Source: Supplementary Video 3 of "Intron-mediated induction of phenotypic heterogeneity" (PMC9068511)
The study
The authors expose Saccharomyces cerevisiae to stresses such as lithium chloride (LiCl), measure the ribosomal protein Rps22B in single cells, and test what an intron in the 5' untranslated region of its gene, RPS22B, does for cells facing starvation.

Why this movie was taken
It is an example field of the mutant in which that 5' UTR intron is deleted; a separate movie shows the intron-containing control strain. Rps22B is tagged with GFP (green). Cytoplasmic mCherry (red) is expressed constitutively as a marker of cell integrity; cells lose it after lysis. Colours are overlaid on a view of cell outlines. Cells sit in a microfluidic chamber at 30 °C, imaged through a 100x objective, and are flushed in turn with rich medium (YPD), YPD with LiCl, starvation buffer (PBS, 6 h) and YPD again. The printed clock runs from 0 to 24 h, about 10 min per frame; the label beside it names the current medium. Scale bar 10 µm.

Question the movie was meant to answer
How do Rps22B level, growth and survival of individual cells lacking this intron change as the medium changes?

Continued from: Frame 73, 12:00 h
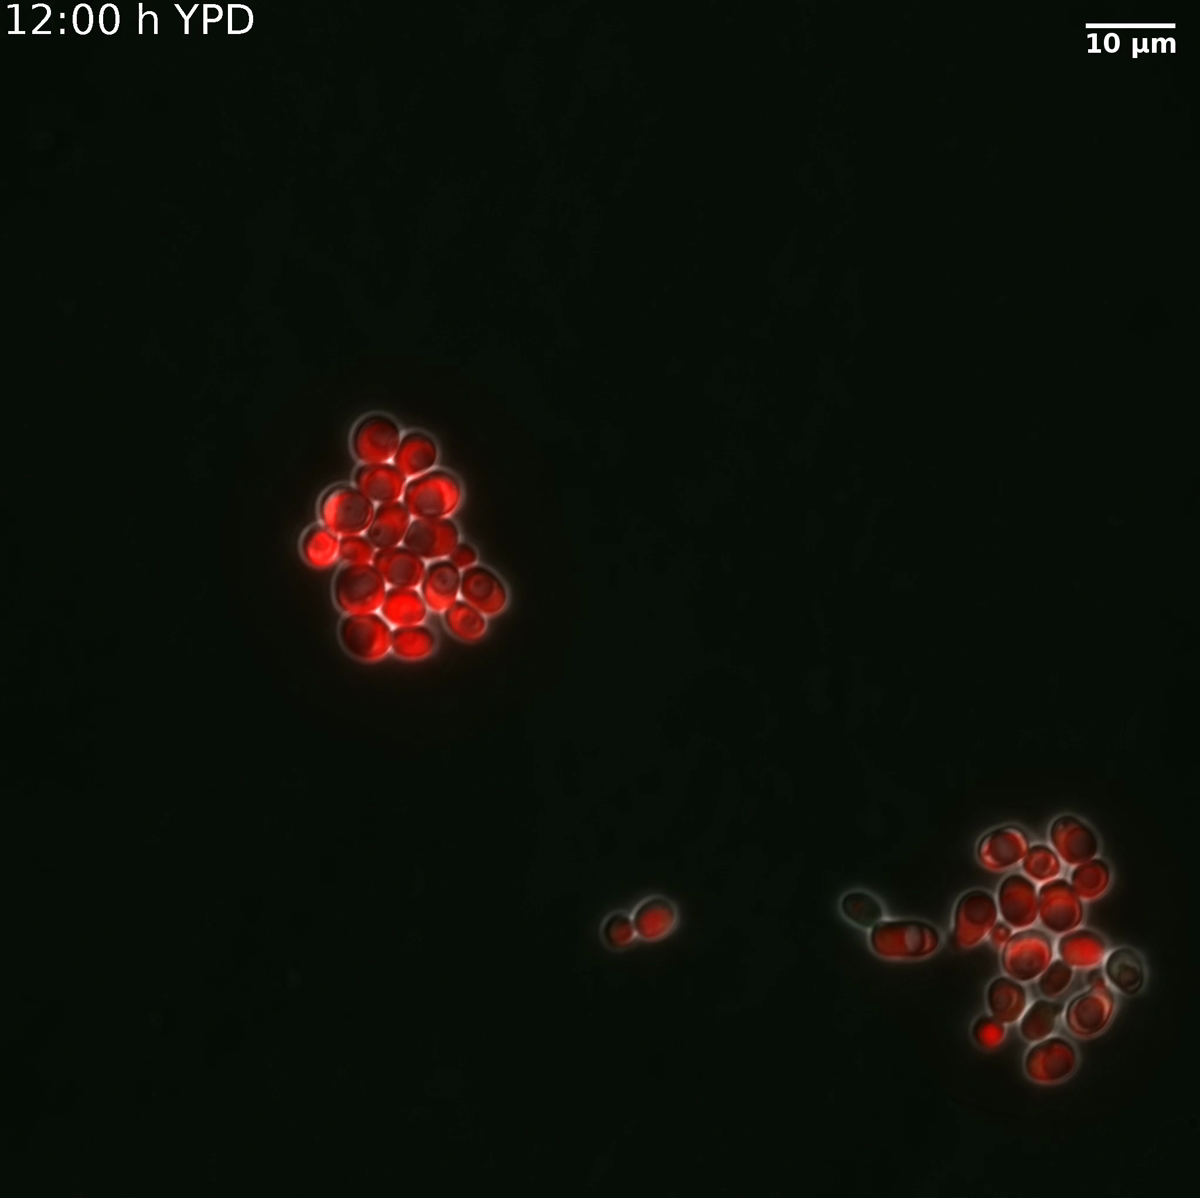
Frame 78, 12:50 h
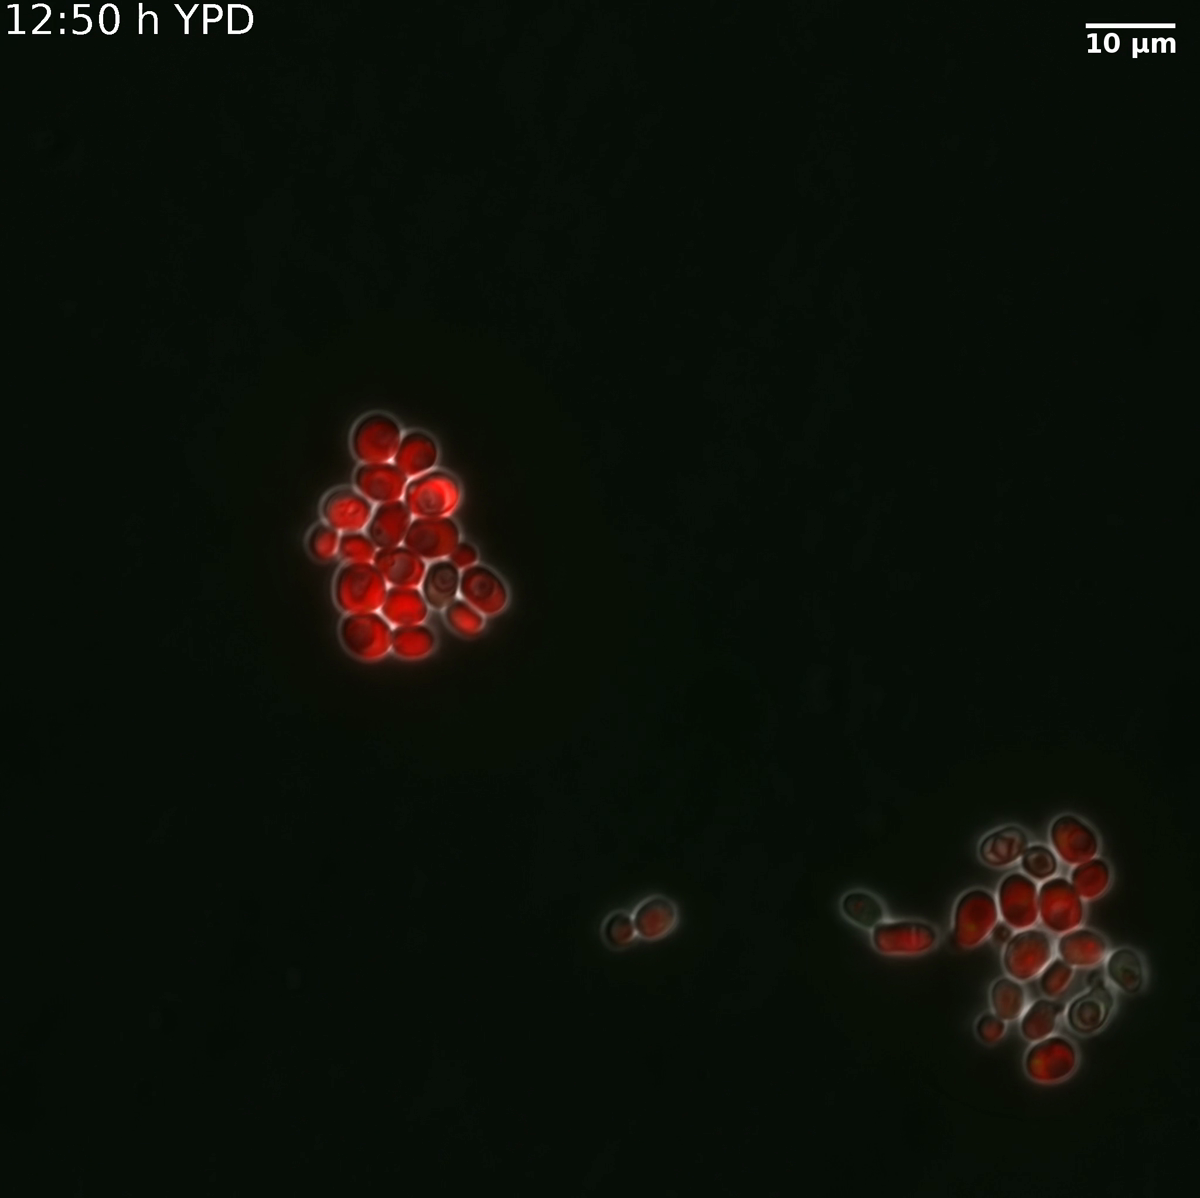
Refeeding has not rescued the damaged mutants: death has spread to the upper group, and after 50 minutes in YPD no survivor shows a new bud. One cell there fades from about 12:10 and has lost most of its mCherry by 12:30. Three others become more evenly filled and shrink by about 12:20, consistent with vacuole collapse, but still hold mCherry. The elongated mother also shrinks and her vacuole narrows to a thin band, yet she stays bright.

In the lower group, an outer cell and its small neighbour lose most mCherry, as do a cell near the opposite margin and the tiny stalled bud. The large rounded compartment stays visible in some emptied cells, so plasma-membrane leakage can come first; vacuole rupture is not a required step. The solitary mother, whose vacuole had collapsed, fades more slowly. The two dim inner cells did not fade further, so I may have called them dying too early.

Some deaths began after YPD returned, so refeeding may add osmotic or metabolic stress, or merely expose starvation injury. Two intact cells, the lowest one and the one facing the elongated mother, regain a compact GFP patch by about 12:20–12:50. This may be the first renewed Rps22B synthesis, though autofluorescence is possible; there is no general rise.

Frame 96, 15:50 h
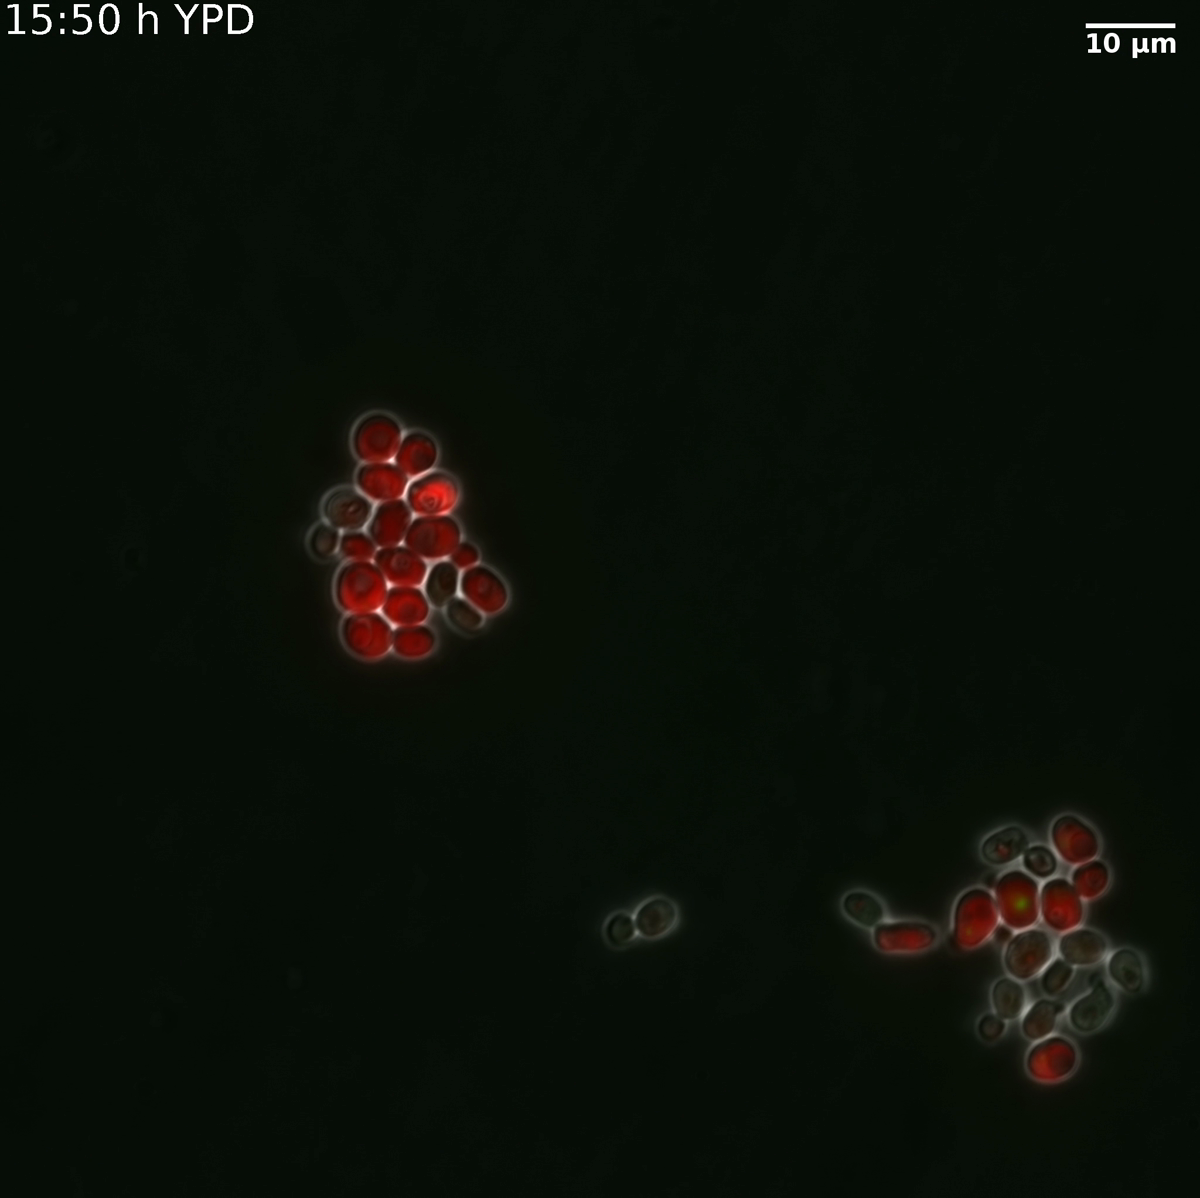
Starvation damage keeps killing mutants for hours after YPD returns, while at most one cell shows early signs of restarting. In the upper group, a small cell beside the first emptied one loses most mCherry by about 13:50, and two neighbours on the opposite edge fade more slowly, until about 15:20. The solitary pair empties too. So does most of the lower group's far half, including the two dim inner cells; my original reading of them as dying was probably right. These slow losses suggest gradual leakage from injured membranes or protein breakdown after death. Vacuole collapse is not always followed quickly by leakage: the elongated mother's vacuole is gone by about 13:10, yet she keeps her mCherry.

The mCherry-retaining cells have not visibly enlarged, so integrity alone doesn't show recovery. One lower-group cell develops a Rps22B-GFP focus, faint by about 13:40 and strong by 15:10, probably new protein concentrating in the nucleus or nucleolus as ribosome production resumes. A tiny bud may be emerging at its edge, but this needs confirmation. The early GFP patches of the lowest cell and the cell facing the elongated mother fade by about 14:30–15:00, though the latter regains a spot by 15:50.

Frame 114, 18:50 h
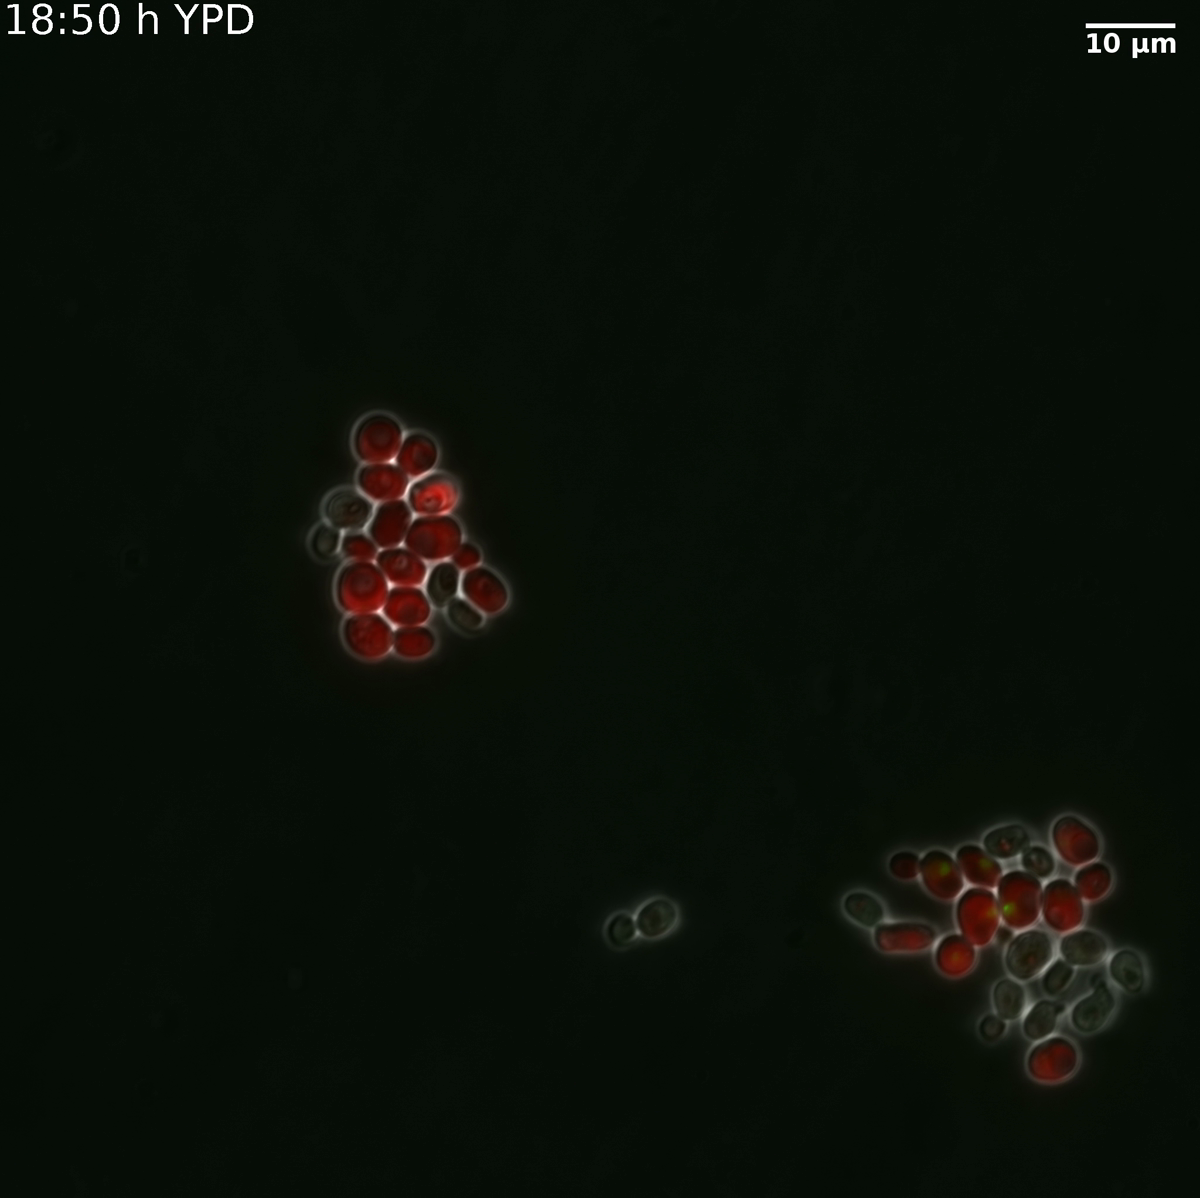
Two mutant cells in the lower group have returned to the division cycle, roughly four to five hours after refeeding. The possible bud on the cell with the Rps22B-GFP focus was real: it is distinct by 16:10 and nearly full-sized by about 17:50, when its mother starts another. The daughter has its own small bud by 18:20. This first cycle takes about two hours, slower than in the original YPD. The neighbouring mother facing the elongated cell grows a bud that is obvious by 17:20 and large by 18:50.

Compact Rps22B-GFP foci now appear in both growing families, in mothers and daughters alike, but not in the intact non-growing cells. In the first founder the focus breaks up at about 16:50–17:00 just as one appears in her bud, and then re-forms, as expected if it sits in a dividing nucleus. This fits nuclear or nucleolar protein feeding renewed ribosome assembly, although no marker confirms it.

The upper group loses no further cells, yet none buds or clearly enlarges. Its cells may be dormant, or too damaged to restart despite retaining mCherry; integrity overestimates recovery so far.

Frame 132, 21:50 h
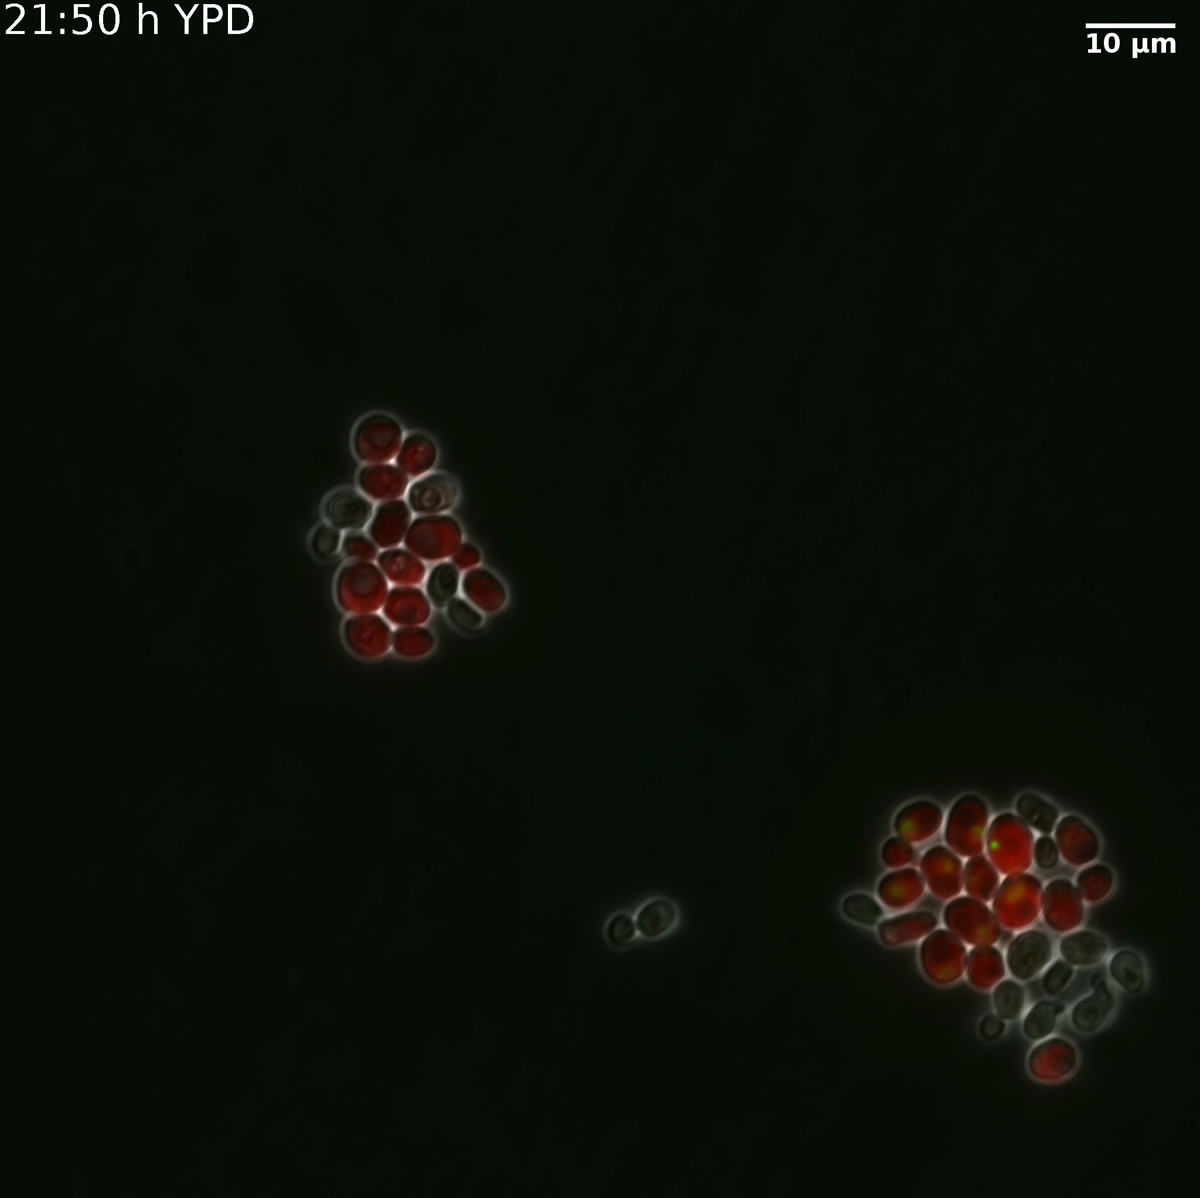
Regrowth now rests on the two restarted families alone: they go from 6 to 11 cell bodies in three hours, nearer 200 minutes per doubling than the 110 of the original YPD phase. Recovery varies within them. The founder that restarted first makes a third bud around 19:20. Her second daughter buds at about 20:30, and her first daughter rebuds by 20:10 while that daughter's own daughter has a bud by 21:50. The other founder takes more than three hours to rebud, by about 20:20.

The first founder's third division looks abnormal. At about 20:30–20:40 a sharp GFP dot appears at the junction with her new daughter and then inside it, while the founder keeps a large diffuse patch. Afterwards neither buds, and the mCherry of both climbs as they swell. They probably keep making protein without dividing; unequal segregation of nuclear material or of an aggregate could explain this.

Elsewhere Rps22B-GFP patches persist, including in newly born cells, so synthesis is probably keeping up with dilution. Delayed death continues: an intact upper-group cell dims around 20:20 and has lost most mCherry by 20:50, nearly nine hours after refeeding. The elongated cell fades modestly, which may be early leakage. No other intact cell buds.

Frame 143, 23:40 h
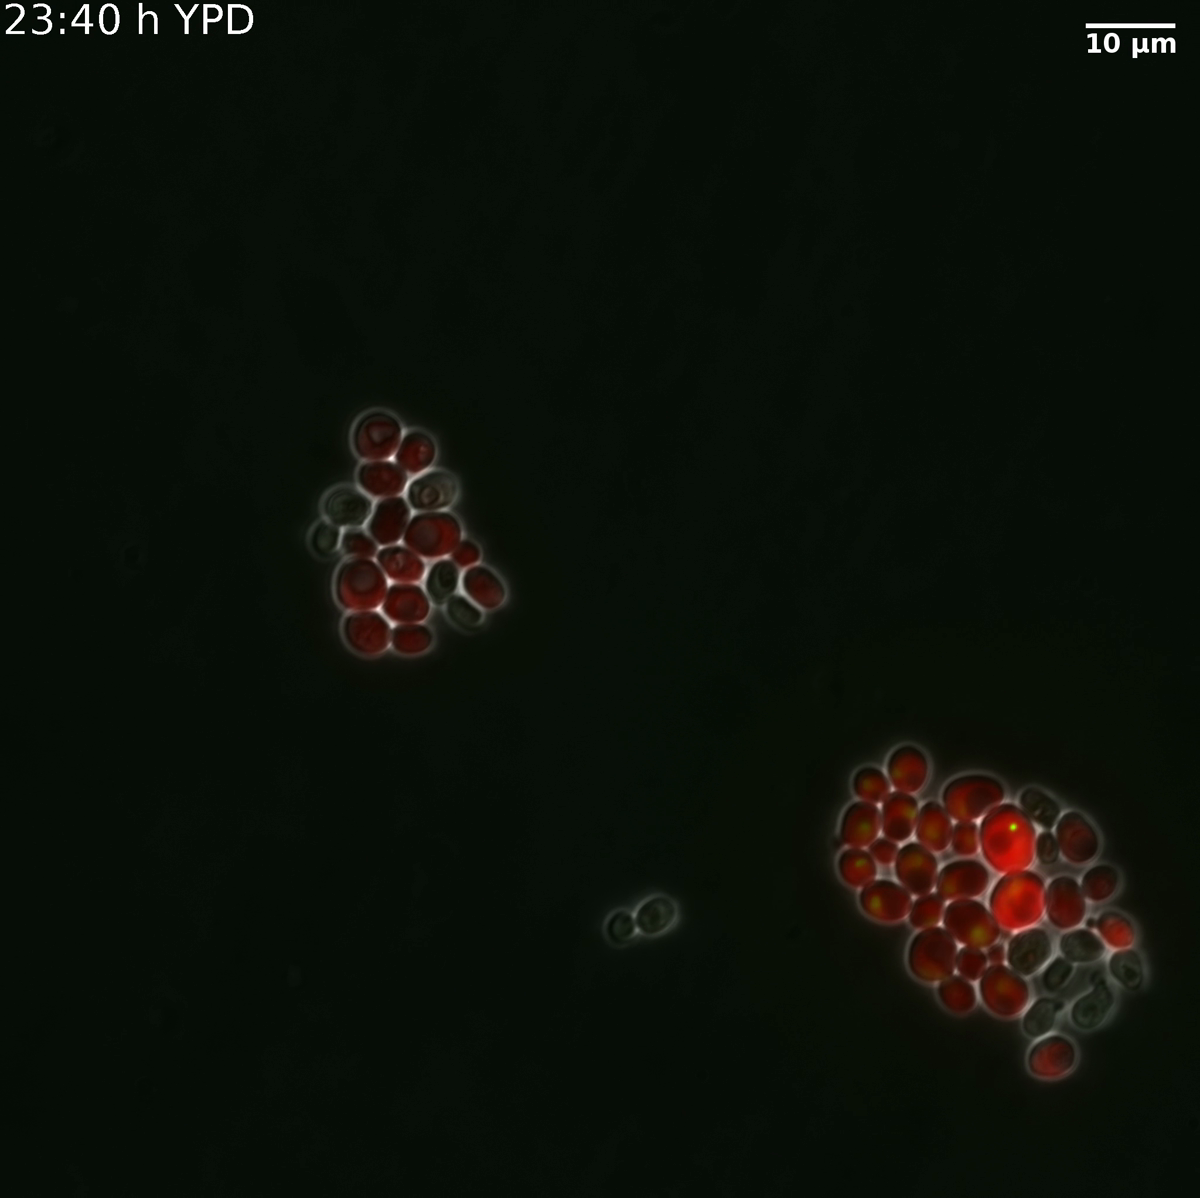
Regrowth in the two restarted families has regained its original pace: they go from 11 to about 22 cell bodies in 110 minutes, matching the first YPD phase. Their outermost cell has a bud by 23:00 that is a sizeable daughter by 23:40. Rps22B-GFP patches remain across generations, so renewed ribosome production probably supports this pace.

The first founder and her third daughter do not take part. They keep swelling without budding, and their mCherry is now more than three times its level of about three hours ago. Their protein synthesis has clearly recovered, so the block lies in Start or division, perhaps after a faulty mitosis. The daughter carries a sharp, mobile GFP dot, more like an aggregate or fragment than an ordinary nucleus. Resuming division thus did not guarantee lasting recovery.

The elongated cell loses its mCherry by about 22:40–23:00, confirming early leakage nearly ten hours after her vacuole collapsed; it and several lysed cells are gone by 23:20. An mCherry-positive cell lodged among the dead came with the flow. The upper group stays intact but static, so recovery depends on few survivors; only the control can tie this to the intron.

